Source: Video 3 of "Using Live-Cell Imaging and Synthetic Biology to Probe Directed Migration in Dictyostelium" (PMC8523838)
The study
A review with practical advice on imaging, acutely perturbing and quantifying the signalling and cytoskeletal networks that drive migration in the social amoeba Dictyostelium discoideum. The authors illustrate the methods with their own example movies.

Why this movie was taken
It is the example for measuring fluorescent signals on the bottom (substrate-attached) membrane. Giant cells, which the paper describes as made by fusing many cells with electric pulses, offer a large flat membrane to film. The cell is of the AX2 strain; no drug or stimulus is mentioned. Green is PHcrac, a biosensor that binds the membrane lipid PIP3; magenta is PTEN, the enzyme that removes PIP3. Unbound biosensor can also be seen in the cytoplasm. Scanning confocal, a single two-colour panel, 10 frames; the printed clock runs from 00:00 to 01:30, read as min:s, so about 10 s apart. Scale bar 5 µm.

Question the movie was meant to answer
How are the PIP3 sensor and PTEN distributed on the bottom membrane of a giant cell, and does either distribution change over time?

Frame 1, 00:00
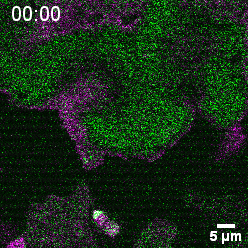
The giant cell presses a broad stretch of membrane against the substrate, so its front-like and back-like lipid states can be mapped side by side on one surface. From other work in Dictyostelium, PI3-kinases downstream of Ras make PIP3 from PIP2, and PIP3-rich membrane supports actin-driven protrusion. PTEN turns PIP3 back into PIP2 and binds better to PIP2-rich membrane, while PIP3 suppresses its stable binding [PMC6203803], so the two states tend to exclude each other, and the boundaries between them can travel as waves without any external stimulus. The movie tests whether that holds here.

At the start, the membrane is already divided. PHcrac dominates wide areas reaching into the rounded lobes, each many micrometres across, while PTEN is concentrated in the concave cleft between two lobes, down the adjoining flank to a pointed corner, in a broad area deeper in the cell, and as a thin rim along much of the edge. The lobes are therefore probably PIP3-rich and front-like, and the cleft and flank back-like. Unbound PHcrac in the cytoplasm adds to its signal, so PIP3 is best inferred where PHcrac is high and PTEN is low. Around the cleft's PTEN, a band roughly 3–5 µm wide is poor in both, so losing one state does not automatically mean gaining the other. The deeper PTEN area instead ends at a sharp PTEN line, perhaps a fold or a lobe margin. One frame cannot show whether these borders are moving.

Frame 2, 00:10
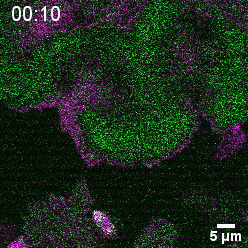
The PHcrac-rich lobes are pushing outward, which supports reading them as front-like. The rounded margin of the central lobe has advanced by roughly 1.5–3 µm in 10 s, and by nearly 4 µm where it faces the neighbouring lobe. The PTEN-rich flank holds its position and only its pointed corner draws in slightly, as expected of back-like membrane. Actin is not labelled, but PIP3-linked actin assembly is probably driving the spread.

The lipid pattern is shifting too. PHcrac stays strong toward the advancing margin but has thinned in the interior behind it, while a diffuse PTEN patch, faint before, has roughly doubled deeper in the cell, toward the notch with the neighbouring lobe. It is separate from the edge in this plane, unlike the incursions described in smaller cells, where PTEN enters the attached membrane from the perimeter [PMC3199247]. Along the inner side of the flank, PTEN has dropped by about half although PHcrac has not yet risen there, so PTEN seems to let go before PIP3 builds up. This could be a PIP3 zone travelling outward, although one interval cannot establish a wave. PTEN still lines the advancing edge, perhaps because PIP3 has not reached the outermost membrane, or because the sidewall is seen edge-on; the rim alone therefore does not mark a back. The cleft remains PTEN-rich.

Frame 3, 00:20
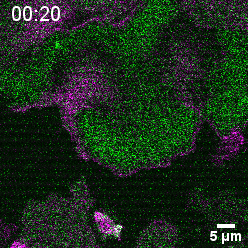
The central lobe keeps advancing, but protrusion is now uneven: its middle margin has moved out by about 2–3 µm and the side facing the neighbouring lobe has bulged further, while the PTEN-marked pointed corner has pulled back and blunted. Local PIP3-linked actin assembly in front-like membrane, with contraction or weaker adhesion at the corner, would explain this, though neither is labelled.

The lipid boundary is moving as well. PHcrac has spread toward the flank, where the PTEN band has narrowed, so the back-like state there is not fixed. PHcrac is filling membrane from which PTEN had already begun to leave by 00:10, so PTEN loss probably helps to permit the PIP3 rise rather than only resulting from it. Farther in from the cleft, the opposite happens: the PTEN patch seen at 00:10 is broader and stronger, consistent with membrane returning to a PIP2-rich state behind the PIP3 zone. Opposite changes at two borders suit a travelling pattern better than uniform bleaching or a focus shift, but two intervals are still too few to call it a wave.

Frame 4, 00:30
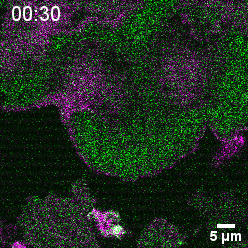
The front-like state now governs almost the whole free margin of the central lobe. Its edge has smoothed into a continuous arc: the leading part advanced only about 1–1.5 µm, more slowly than before, while the shoulders filled out by about 2 µm. The PTEN-marked corner was absorbed, and the flank's PTEN band shrank to a thin rim with PHcrac close behind. The corner's earlier retraction was therefore transient, not a lasting back. Even spreading suggests PIP3-linked protrusion along the arc, with membrane tension probably rounding it.

Behind this zone, membrane is leaving the PIP3 state and then binding PTEN. The deep patch toward the neighbouring lobe has broadened, PTEN near the cleft reaches farther inward, and between them PHcrac has sunk to its lowest level while PTEN is only starting to rise. PIP3 loss therefore comes first here, with PTEN refilling afterwards. In the lobe across the cleft, PTEN encroaches on the PHcrac area from the inner side in the same way, but most of that lobe's outer margin stays where it was. Three intervals of outward displacement favour travelling lipid domains, though a complete wave cycle has not been seen.

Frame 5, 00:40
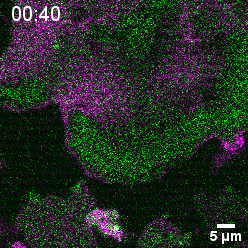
The PIP3 zone is now narrowing into a band along the advancing margin because its trailing side moves faster than the cell edge. PTEN from the cleft has spread about 3 µm into the central lobe, whereas the lobe's tip has advanced about 1–2 µm and its lower flank about 2–2.5 µm. PHcrac is left as a crescent behind the margin. Between the two, the middle of the lobe has lost most of its excess PHcrac while PTEN there is still low. Locally bound PTEN is therefore unlikely to have started the PIP3 loss; reduced synthesis, or PTEN too transient to show, could have. Where PTEN has arrived, its stronger signal argues against simple bleaching or a focus change, and a dim cell nearby keeps the same PTEN level.

On the far side, the central and neighbouring lobes have filled in the notch between them by roughly 2–3 µm, with PHcrac-rich membrane now continuous behind it. PIP3-linked protrusion is probably spreading both margins into this gap.

The lobe across the cleft also has a narrower PHcrac band as PTEN encroaches. Behind that band, its PTEN-rich membrane has withdrawn, exposing bare substrate. This is clearer evidence of back-like retraction than the transient corner, although contraction and loss of adhesion cannot be distinguished.

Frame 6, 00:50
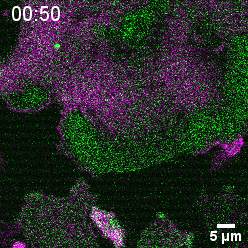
Protrusion has failed locally in the central lobe as its PIP3 signal weakens. Its tip and the adjoining margin toward the neighbouring lobe have retracted by roughly 3–4 µm although some PHcrac still reaches that edge, while the flank facing the cleft and the margin in the notch have pushed out by about 2–3 µm. PHcrac behind the tip is about a quarter lower than at 00:30 yet above the level of PHcrac-depleted membrane, so remaining PIP3 does not guarantee advance, but this is not a retraction at full PHcrac. Actin support may have failed locally, or tension and weak adhesion pulled the edge in. The PTEN rim persists on the advancing margins but is largely lost at the retracted edge; it had been fading there while the edge still advanced, so a rim does not mark a back.

Behind the margin, the cleft and deep PTEN patches have nearly merged across the lobe. PTEN continues outward, narrowing the PHcrac crescent, which is strongest at its two advancing sides. Across the cleft, PHcrac has shrunk to an oval patch in a rounded lobe, while the PTEN-rich edge behind it withdraws another 2 µm or so.

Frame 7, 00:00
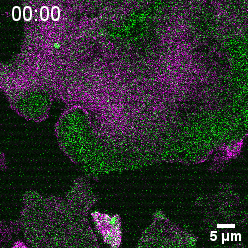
PTEN is moving into the membrane behind the central lobe's stalled middle, which had already lost most of its PHcrac, so the PIP3 crescent is reduced to two protruding ends. The PTEN front jumps about 6 µm outward, its fastest advance so far, and PHcrac between the ends is thin and mottled, close to the level of PHcrac-depleted membrane. PTEN thus looks more like the state that fills in after PIP3 than the agent that first split the crescent. The tip makes no recovery. Toward the neighbouring lobe, however, the margin bulges another 2–3 µm, and the cleft-facing end has smoothed from a ragged edge into a PTEN-rimmed knob. That rounding could reflect renewed actin-driven spreading or pressure-driven swelling, which the labels cannot distinguish.

Across the cleft, the small PHcrac-rich lobe moves outward about 2–3 µm and leans toward the central lobe, while the PTEN-rich edge behind it withdraws another 1–2 µm. The lobe is therefore being displaced as a unit, with front-like advance and back-like retraction occurring together.

The clock reads 00:00, but the continuing shapes place this frame after 00:50, so it is probably 01:00.

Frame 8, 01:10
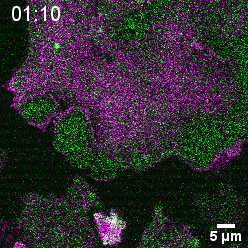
PTEN has now reached the stalled middle of the central lobe's margin, so the PIP3 crescent has nearly split into two separate fronts. Between its ends PHcrac is sparse, and on the side toward the neighbouring lobe this margin has drawn in about 1–1.5 µm, forming a PTEN-rimmed indentation. On either side, PHcrac-rich bulges advance roughly 2 µm. Protrusion thus seems to follow the surviving PIP3, although tension between the bulges could also pull the gap inward.

Across the cleft, the small PHcrac-rich lobe moves another 2 µm or so toward the central lobe. The two margins nearly touch, leaving a small pocket of bare substrate behind them, but their PTEN-lined borders remain distinct, so no fusion is evident. The PTEN-rich edge behind withdraws by about 2–3.5 µm along most of its length and becomes ragged, with PTEN-bright points that are probably adhesions or retraction fibres releasing late.

The 01:10 clock supports placing the previous frame at 01:00.

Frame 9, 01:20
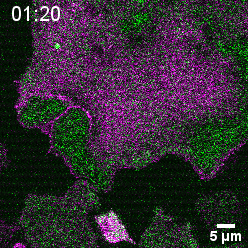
The small lobe across the cleft has met the central lobe, closing the pocket of bare substrate between them. PHcrac lies on both sides of the contact, but a straight PTEN line still separates them, so there is no sign of fusion. PTEN is brighter here probably because two membranes are pressed together and seen edge-on, so the line need not mark a back-like zone. The same may apply to the sharp PTEN line where the central knob abuts the cell body.

The two surviving PIP3 fronts keep advancing, each about 3 µm at its tip, while the PHcrac-poor middle barely moves. This strengthens the link between PIP3 and protrusion. One front narrows as it reaches a dim nearby cell; the other sharpens to a point, and the PTEN patch beside it thins to a rim. Deeper in, PTEN intensifies toward the neighbouring lobe.

The PTEN-rich rear withdraws another 1–3 µm, leaving a thin PTEN-marked thread that supports the retraction-fibre reading.

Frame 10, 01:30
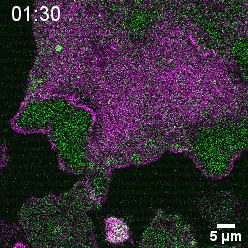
The two PHcrac-rich lobes that met at the cleft now form one continuous PHcrac-rich area: the PTEN line that separated them has vanished within 10 s. The lobes may have fused, although one could have slid over the other or the contact left the focal plane. Another sharp PTEN line inside the cell, toward the neighbouring lobe, was present at 01:10, missing at 01:20 and is back now, so a line can disappear without fusion. The shared outer rim against the cell body persists.

The far lobe pushes its outer margin forward about 2 µm, while part of the knob's flank draws in by about 1 µm. The PTEN-rich rear withdraws 1–3 µm, loses its thread and smooths, consistent with retraction fibres releasing. A narrow process extends roughly 5 µm along or over the dim cell with mixed PHcrac and PTEN; overlap with that cell could cause the mixing. The other front blunts and shifts about 2 µm away from the PHcrac-poor middle, which draws in slightly.

Beside the knob, the site of the old flank corner is strongly PTEN-rich again, after holding PTEN at 00:00 and PHcrac from about 00:30. That is one PTEN–PHcrac–PTEN sequence at a fixed place, although the edge has moved around it. Over 90 s the distributions stayed largely complementary, supporting travelling lipid domains, but one sequence at one site does not show repeating waves.

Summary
The giant cell divides its attached membrane into two largely exclusive states, with a band poor in both at many borders. In Dictyostelium generally, Ras-driven PI3-kinase makes PIP3, which supports actin-based protrusion, while PTEN removes PIP3 and favours PIP2-rich membrane; PIP3 in turn suppresses PTEN binding [PMC6203803].

At 00:00, PHcrac filled the lobes and PTEN held the cleft, the flank and a deeper area. By 00:30, PHcrac-rich membrane had spread over the central lobe's margin and replaced most flank PTEN. Behind it PHcrac fell first and PTEN followed, and by 00:50 the PTEN patches had nearly merged, leaving a PHcrac crescent. The lobe tip then retracted as its PHcrac weakened. By 01:10, the PTEN front from the cleft had moved outward roughly 16 µm, reaching the stalled middle, and PHcrac survived mainly in two protruding ends.

From 00:40 the PTEN-rich rear across the cleft withdrew, and from about 01:00 its small PHcrac lobe advanced. That lobe met the central one at 01:20, and they looked continuous at 01:30. Mean PTEN signal over the giant cell's visible membrane rose about threefold, probably by recruitment from the cytoplasm. Local loss of PIP3 followed by PTEN return fits the pattern, but neither reaction was measured.

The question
The movie answers most of it. The distributions are broadly complementary, and both change within tens of seconds. Compare 00:00, 00:20, 00:50 and 01:10: PTEN is lost from the flank while it spreads through the interior, and PHcrac contracts to the margin and then to separate ends. These opposite changes argue against bleaching alone, and a dim neighbouring cell shows no PTEN rise. Three limits remain. Unbound PHcrac and thin PTEN rims mean high PHcrac is not pure PIP3 and a rim is not a back. One site, the old flank corner, went from PTEN to PHcrac and back to PTEN, but no site repeated this, so travelling domains are supported and repeating waves are not shown. The seventh frame's 00:00 label, probably 01:00, barely affects this.

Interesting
First, PTEN lags. Wherever the interior changed state, PHcrac had half fallen about 20–35 s before PTEN rose, and on the flank PTEN left about 10 s, one frame, before PHcrac filled in. Visible PTEN binding is thus unlikely to trigger PIP3 loss; a drop in PI3-kinase activity, or PTEN bound too briefly to see, may come first. Confidence in the order is high for the interior and moderate for the flank, and in the cause low. Film a Ras or PI3-kinase reporter with a PIP2 sensor at 1–2 s, and repeat with phosphatase-dead PTEN.

Second, PIP3 and advance partly uncouple at 00:50: the tip retracts with PHcrac reduced by about a quarter but not gone, and with its PTEN rim largely lost. PIP3 may have fallen below a threshold, or actin or adhesion may have failed. Confidence in the retraction is high, in the cause low. Film an actin reporter and adhesion by interference reflection, and trigger PI3-kinase locally with light.

Third, by 01:10–01:30 the cleft-side lobes show even PHcrac inside sharp PTEN outlines. They may be raised lobes sectioned through cytoplasm, which would make PHcrac there partly unbound, although it stays about 1.5 times the level in PTEN-rich membrane. The PTEN line between them vanishes by 01:30, but another internal line comes and goes between frames, so confidence in fusion is low. Use fast z-stacks, TIRF, a cytosolic volume marker or a PHcrac mutant that cannot bind PIP3, and photoactivated cytosolic dye crossing the contact.

